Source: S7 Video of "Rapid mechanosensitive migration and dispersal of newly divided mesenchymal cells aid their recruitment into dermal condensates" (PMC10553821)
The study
The authors film pieces of embryonic mouse and chicken skin in culture and track individual mesenchymal (dermal) cells before, during and after division, comparing them with cells not seen to divide. Some dermal cells gather into dermal condensates, the precursors of the hair follicle's dermal papilla.

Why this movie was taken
It is part of the basic description of division in unmanipulated skin, here looking at a dermal condensate. The tissue is a cultured embryonic day 13.5 TCF/Lef::H2B-GFP mouse skin explant, filmed by confocal microscopy. Green is H2B-GFP, which labels mesenchymal cell nuclei; cell bodies and matrix are not visible. Magenta and cyan dots were added by the authors to mark nuclei they followed; magenta and cyan circles mark the point at which a followed cell divides. Single panel. The printed clock (read as h:min:s) runs from 00:00:00 to 05:50:00, with images 10 min apart; a few frames may be repeats. Scale bar 50 µm. Whether each frame is one plane or a projection is not stated.

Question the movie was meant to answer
How do the marked cells and their daughters behave around division, and where are they relative to the condensate and to each other?

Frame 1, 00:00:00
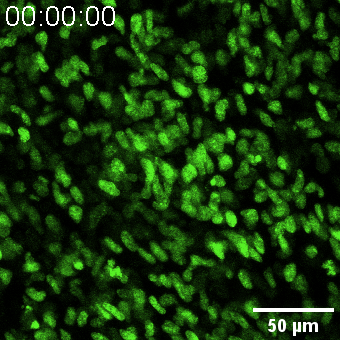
The mesenchymal cells of this embryonic dermis lie beneath the epidermis in a loose matrix, and at E13.5 some begin gathering into dermal condensates, the precursors of the dermal papilla. In mouse skin, other work shows that epidermal signals, notably FGF20 from the placode, draw these cells together, largely by migration, and that condensate cells tend to leave the cell cycle. H2B-GFP marks chromatin under a Wnt/β-catenin-responsive promoter. Because histone fusions are long-lived, a nucleus's brightness reflects accumulated Wnt response, chromatin compaction and depth, not just current signalling.

Dividing mesenchymal cells normally round up, condense their chromosomes and separate into two daughters that must regain shape and motility. Following marked cells will test how division alters their movement, and whether daughters stay together or approach the condensate.

At the start, no cell is yet marked. Nuclei crowd and overlap near the middle of the field, probably the condensate or its beginnings, but its edge is indistinct. Around it, many nuclei are elongated and separated by dark gaps that presumably hold cell bodies and matrix. Most have diffuse interphase chromatin; a few compact, bright or lobed ones could be mitotic or dying, which one frame cannot decide.

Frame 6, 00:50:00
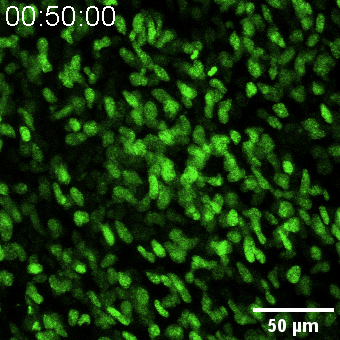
Mesenchymal cells are dividing in the looser dermis around the crowded centre, with five divisions by 00:50. The lobed, bright nucleus below and to one side of the centre was mitotic: its chromatin compacts by 00:10 and has split into two masses roughly 20 µm apart by 00:20. By 00:50 the probable daughters lie nearer 30 µm apart, one elongated, with more diffuse chromatin. Anaphase separation is therefore fast, while further spreading is slower and probably reflects cytokinesis and renewed motility.

On the opposite side, a granular nucleus condenses and separates by 00:20; a neighbour does so by 00:50, leaving two compact chromatin masses about 15 µm apart. Near the first division, a dimmer nucleus goes from plate at 00:20 to two bars about 13 µm apart at 00:30, and a plate far out in the dermis at 00:10 is followed by a single bar, its sister probably out of view.

No division is clear within the crowded region, though overlapping nuclei could hide one. Two very bright, compact chromatin bodies beside the centre fade by 00:40, perhaps debris of dying cells. Central nuclei move apart around a widening nucleus-free gap, perhaps holding matrix or an unlabelled cell body. Condensation has not clearly advanced, and no cell is yet marked.

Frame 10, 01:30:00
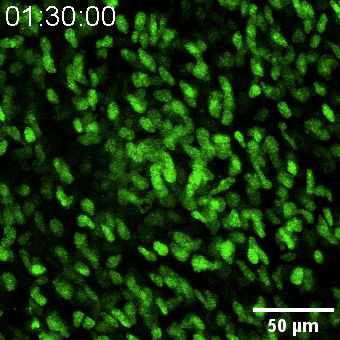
The pair of compact chromatin masses left by the latest division, in the looser dermis, is rebuilding interphase nuclei. By 01:00 neither condensed mass remains. A more diffuse, elongated nucleus occupies the place of the daughter nearer the crowded centre, though it overlaps a neighbour and its identity is only probable. Such rapid loss of compaction fits telophase, when the nuclear envelope reforms and chromosomes decondense; resuming an elongated cell shape probably follows.

Within the crowded region, cells rearrange without visible division. The nucleus-free gap persists, roughly 10 µm across, while its bordering nuclei shift and change shape: one at its edge turns obliquely, and others beside it lengthen and lie closer to parallel. That suggests cells squeezing past one another or being drawn out by contacts and matrix, though changes in depth could contribute. Net gathering is not evident.

A few rounded, bright nuclei nearby could be approaching mitosis, but none has split clearly. No cell is marked yet.

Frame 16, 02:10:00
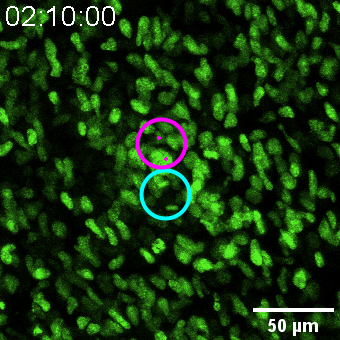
Cells in the crowded centre are dividing, so local crowding does not mean cell-cycle exit here. Whether these dividers are condensate cells or neighbours at its indistinct edge remains open; in other work, 18% of cells in the earliest Sox2-positive condensates still took up EdU, against about 5% later (PMC6107334).

The cyan-marked cell shows the sequence best: its chromosomes form a narrow plate at 02:00, and by 02:10 two parallel bars lie about 16 µm apart, across the plate's former plane. The spindle has thus pulled the sister chromatids apart within one 10-min interval. The dark space around them probably holds the rounded mitotic cell body, which H2B-GFP cannot show. The magenta-marked cell divides one interval earlier. The authors ring it at 01:50, when a narrow oblique bar there is probably its plate; by 02:00 one daughter is a curved chromatin mass and their dots place the sisters about 12 µm apart, widening to 14 µm by 02:10. Overlapping nuclei obscure the second daughter.

Far out in the looser dermis, another cell's plate at 01:50 becomes two bars by 02:00. Beside the nucleus-free gap, a nucleus condenses into a compact bar, probably a metaphase plate, and below the centre a bright nucleus becomes clumped, suggesting mitotic entry. It is too early to judge daughter migration.

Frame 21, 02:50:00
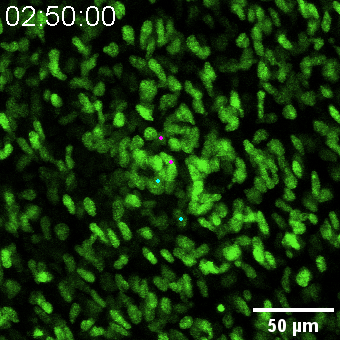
The marked cells finish dividing, but their daughters behave differently. The cyan daughters spread from about 16 µm apart to 21 µm by 02:20 and 27 µm by 02:50, so separation continues but slows after anaphase. One joins the crowded nuclei while its sister moves outward into sparser dermis; their dense chromatin bars become diffuse, consistent with nuclear re-formation. Spindle elongation and cytokinesis probably drive the early spread, with renewed migration perhaps sustaining it. The magenta daughters remain about 14–16 µm apart, perhaps confined by neighbours.

Two predictions from 02:10 hold. The bar beside the nucleus-free gap was a metaphase plate, splitting across its plane by 02:20. The clumped nucleus below the centre also divides by 02:20, and its daughters have more diffuse nuclei about 19 µm apart by 02:50. In the looser dermis, two more cells pass from plate at 02:30 to separated chromatin masses, roughly 10 and 16 µm apart, by 02:40. Division is therefore widespread, not confined to the centre.

Far from the crowded centre, another nucleus becomes speckled, then shrinks into a small, bright sphere without visible daughters, suggesting pyknosis and cell death. A dim nucleus, probably deeper, now shows within the central gap, and net condensation remains unclear.

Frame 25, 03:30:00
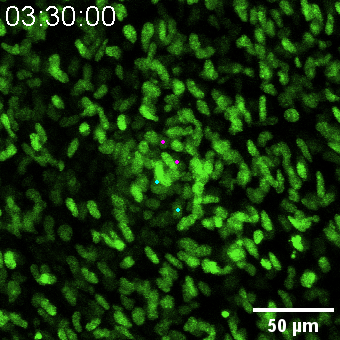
The outer cyan daughter has reversed course and is moving back toward the crowded centre, so its earlier outward travel was a temporary displacement. The sisters are about 28 µm apart at 03:00 and 22 µm at 03:30, mainly because this daughter returns while its sister stays nearly still. Its motion opposes the slight drift of surrounding nuclei, which favours migration or pulling by neighbours over bulk shift; attraction to condensate signals is possible but untested. The magenta daughters remain about 15–17 µm apart.

As this happens, nuclei come to fill more of the central 40 µm, about three quarters of its area against two thirds before, while the surrounding dermis stays as sparse as it was. This is the first sign that the centre is packing more tightly, though nuclei shifting in depth could contribute.

Another mesenchymal cell divides outside the crowded centre: compact chromatin at 03:10 becomes parallel bars about 10 µm apart at 03:20 and two nuclei roughly 18 µm apart at 03:30, again fast anaphase separation. Nearby, a bright, irregular nucleus acquires small detached fragments from about 03:20, probably apoptotic breakup, although abnormal mitosis is possible. The earlier bright sphere still has no daughters, strengthening the case for pyknosis.

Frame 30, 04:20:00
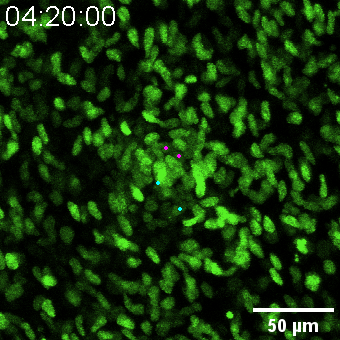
The magenta sisters are now closing on each other, while the cyan sisters hold their spacing: the earlier inward return of the outer cyan daughter has stalled. Magenta separation falls unevenly, from about 15 µm to 12 µm by 03:40, back to nearly 14 µm, then to 9 µm between 04:10 and 04:20. Both sisters contribute: the one nearer the cyan pair makes the first approach, and the other makes most of the last step. Bulk shift cannot bring sisters together from both sides; migration or squeezing by neighbours could, though depth and hand-placed dots leave single steps uncertain. The cyan daughters stay about 21 µm apart.

Three more cells divide. Beside the outer cyan daughter, a dim, probably deeper nucleus clumps at 03:50 and gives two bars about 13 µm apart at 04:00. On the magenta side, outside the crowded centre, chromatin clumped at 04:00 forms parallel bars by 04:10 and probable daughters roughly 14 µm apart by 04:20, one still compact. In the looser dermis below, a plate at 04:00 separates by 04:10.

A ring of nuclei now surrounds a second nucleus-free space, on the far side of a nucleus that bordered the first gap. A central nucleus becomes compact and bright at 04:00, but overlap prevents calling mitosis. The fragmented nucleus and bright sphere persist without daughters, favouring cell death.

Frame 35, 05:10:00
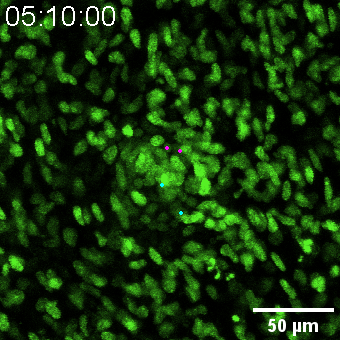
The magenta sisters stay close, so their approach at 04:20 was not a one-frame artefact: they remain about 8–9 µm apart through 05:10. Both lag behind the slight drift carrying nearby nuclei, so the pair shifts relative to its neighbours, by migration or by squeezing past them. The cyan sisters remain about 21 µm apart and move largely with the tissue; the outer daughter has not resumed its approach. Sisters of these two divisions therefore behave differently, one pair drawing together and the other staying apart.

In the dermis below the crowded centre, a bright elongated nucleus becomes irregular by 04:50, beaded by 05:00 and scattered fragments spanning about 15 µm by 05:10. Unpaired pieces and no plate favour apoptotic nuclear breakup, although failed mitosis is possible. The earlier fragmented nucleus and bright sphere persist, so these two remnants are not cleared quickly, although two bright bodies seen at the start were lost from view within 40 min. Whether this death is normal or culture stress is unknown.

The centre remains more tightly packed than in the first hours: nuclei fill more than three quarters of its central 40 µm, against two thirds then, with no change farther out. Cells gathering, the divisions there, or nuclei moving into focus could each contribute.

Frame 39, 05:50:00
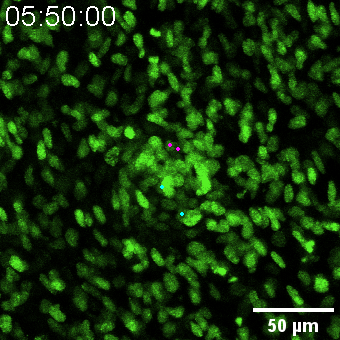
The magenta sisters draw together again, from about 8 µm apart to 5 µm by 05:40, and hold there. That is less than a nucleus's length, so they probably touch or overlap in depth. The pair also moves against the slight drift of its neighbours, favouring migration or squeezing over bulk shift. The cyan sisters stay about 19–21 µm apart, so the two divisions end with opposite outcomes, and two pairs cannot show which is typical.

On the magenta side, beyond the crowded centre, another mesenchymal cell divides: its elongated nucleus becomes clumped at 05:30, a plate lies across its former long axis at 05:40, and by 05:50 two bars are about 17 µm apart. A nucleus beside the centre turns reticular, perhaps in prophase.

The fragmenting nucleus gathers into a compact mass by 05:20 but leaves small pieces outside and does not split. Engulfed apoptotic debris or abnormal mitosis could explain this, so the apoptosis reading is less secure.

The centre ends more tightly packed, with nuclei filling about four fifths of its central 40 µm while the dermis around it is unchanged. This suggests that condensation advanced in the image plane; whether cells moved in, divided there or shifted in depth is not resolved.

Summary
The E13.5 dermis is a population of motile mesenchymal cells that rearrange, divide and sometimes die around a crowded centre, the probable condensate. H2B-GFP reports their nuclei, not their cell bodies or current Wnt signalling. About eighteen divisions are visible, most in the looser dermis, with none clear between 01:00 and 01:50. The magenta cell divided by 02:00 and the cyan cell by 02:10, within or at the edge of the crowded centre. Chromosomes usually went from condensed or plate stage to separated sets within 10–20 min; nuclei then became diffuse as daughters returned to interphase. The cyan sisters spread from about 16 to 28 µm by 03:00, came back to about 22 µm by 03:30 and then stayed 19–22 µm apart. The magenta sisters lay 12–17 µm apart until 03:30, then approached unevenly to 9 µm by 04:20 and about 5 µm by 05:40. Other nuclei shrank or fragmented, probably dying. From about 03:00 the centre packed more tightly: nuclei filled about two thirds of its central 40 µm early and four fifths at the end, while the surroundings did not change. This suggests condensation, but inward movement of nuclei could not be told from ordinary motion, and depth is unknown.

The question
The movie answers this partly. Division moves daughters apart quickly, but these sisters then stay near each other and the centre: the 02:00–03:00 frames show separation, 03:00–03:30 the outer cyan daughter's return, and 03:40–05:50 the magenta sisters' uneven approach. At the end, the magenta sisters lie close together within the crowded region; one cyan sister lies in that region and the other at its looser edge. In the same study's S1, S3 and S8 movies, tracked sisters outside or around condensates ended about 44–69 µm apart, so the sisters here disperse much less. Those pairs were chosen by the authors, so this is a contrast between examples, not a rate. The movie does not show whether cells move differently before division, because marking begins near mitosis, nor whether crowding or condensate signals hold daughters in place. Two pairs, no condensate marker and distances measured only in the image plane limit the answer.

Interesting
1. Cells divided in or beside the crowded centre (02:00–02:20), where condensate cells are expected to leave the cycle. Exit is gradual in other work: 18% of cells in the earliest Sox2-positive condensates took up EdU, against about 5% later (PMC6107334). Condensate cells may therefore still divide early, or these may be neighbours not yet committed. The cyan division and the one beside the gap are certain; cell identity is not. Test: live imaging with a Sox2 reporter and FUCCI, or an EdU pulse with Sox2 staining.

2. Several nuclei shrank or fragmented, and some remnants persisted for hours (a sphere from about 02:40; fragments from about 03:20), while two bright bodies beside the centre were lost from view by 00:40. Death with variable clearance is probable, but whether it is developmental or caused by culture or imaging is unknown, and one fragmenting nucleus could be a failed mitosis. Test: cleaved caspase-3 in fresh and cultured skin, plus a live caspase reporter.

3. Nuclei ringed a nucleus-free space about 10 µm across from 00:40, and a second ring formed by 03:50 on the far side of a nucleus that bordered the first. They are different spaces, and a dim nucleus appeared inside the first, so it was not empty at every depth. Either could be a vessel, matrix or an unlabelled cell; confidence is low. Test: CD31 and membrane staining in three dimensions.

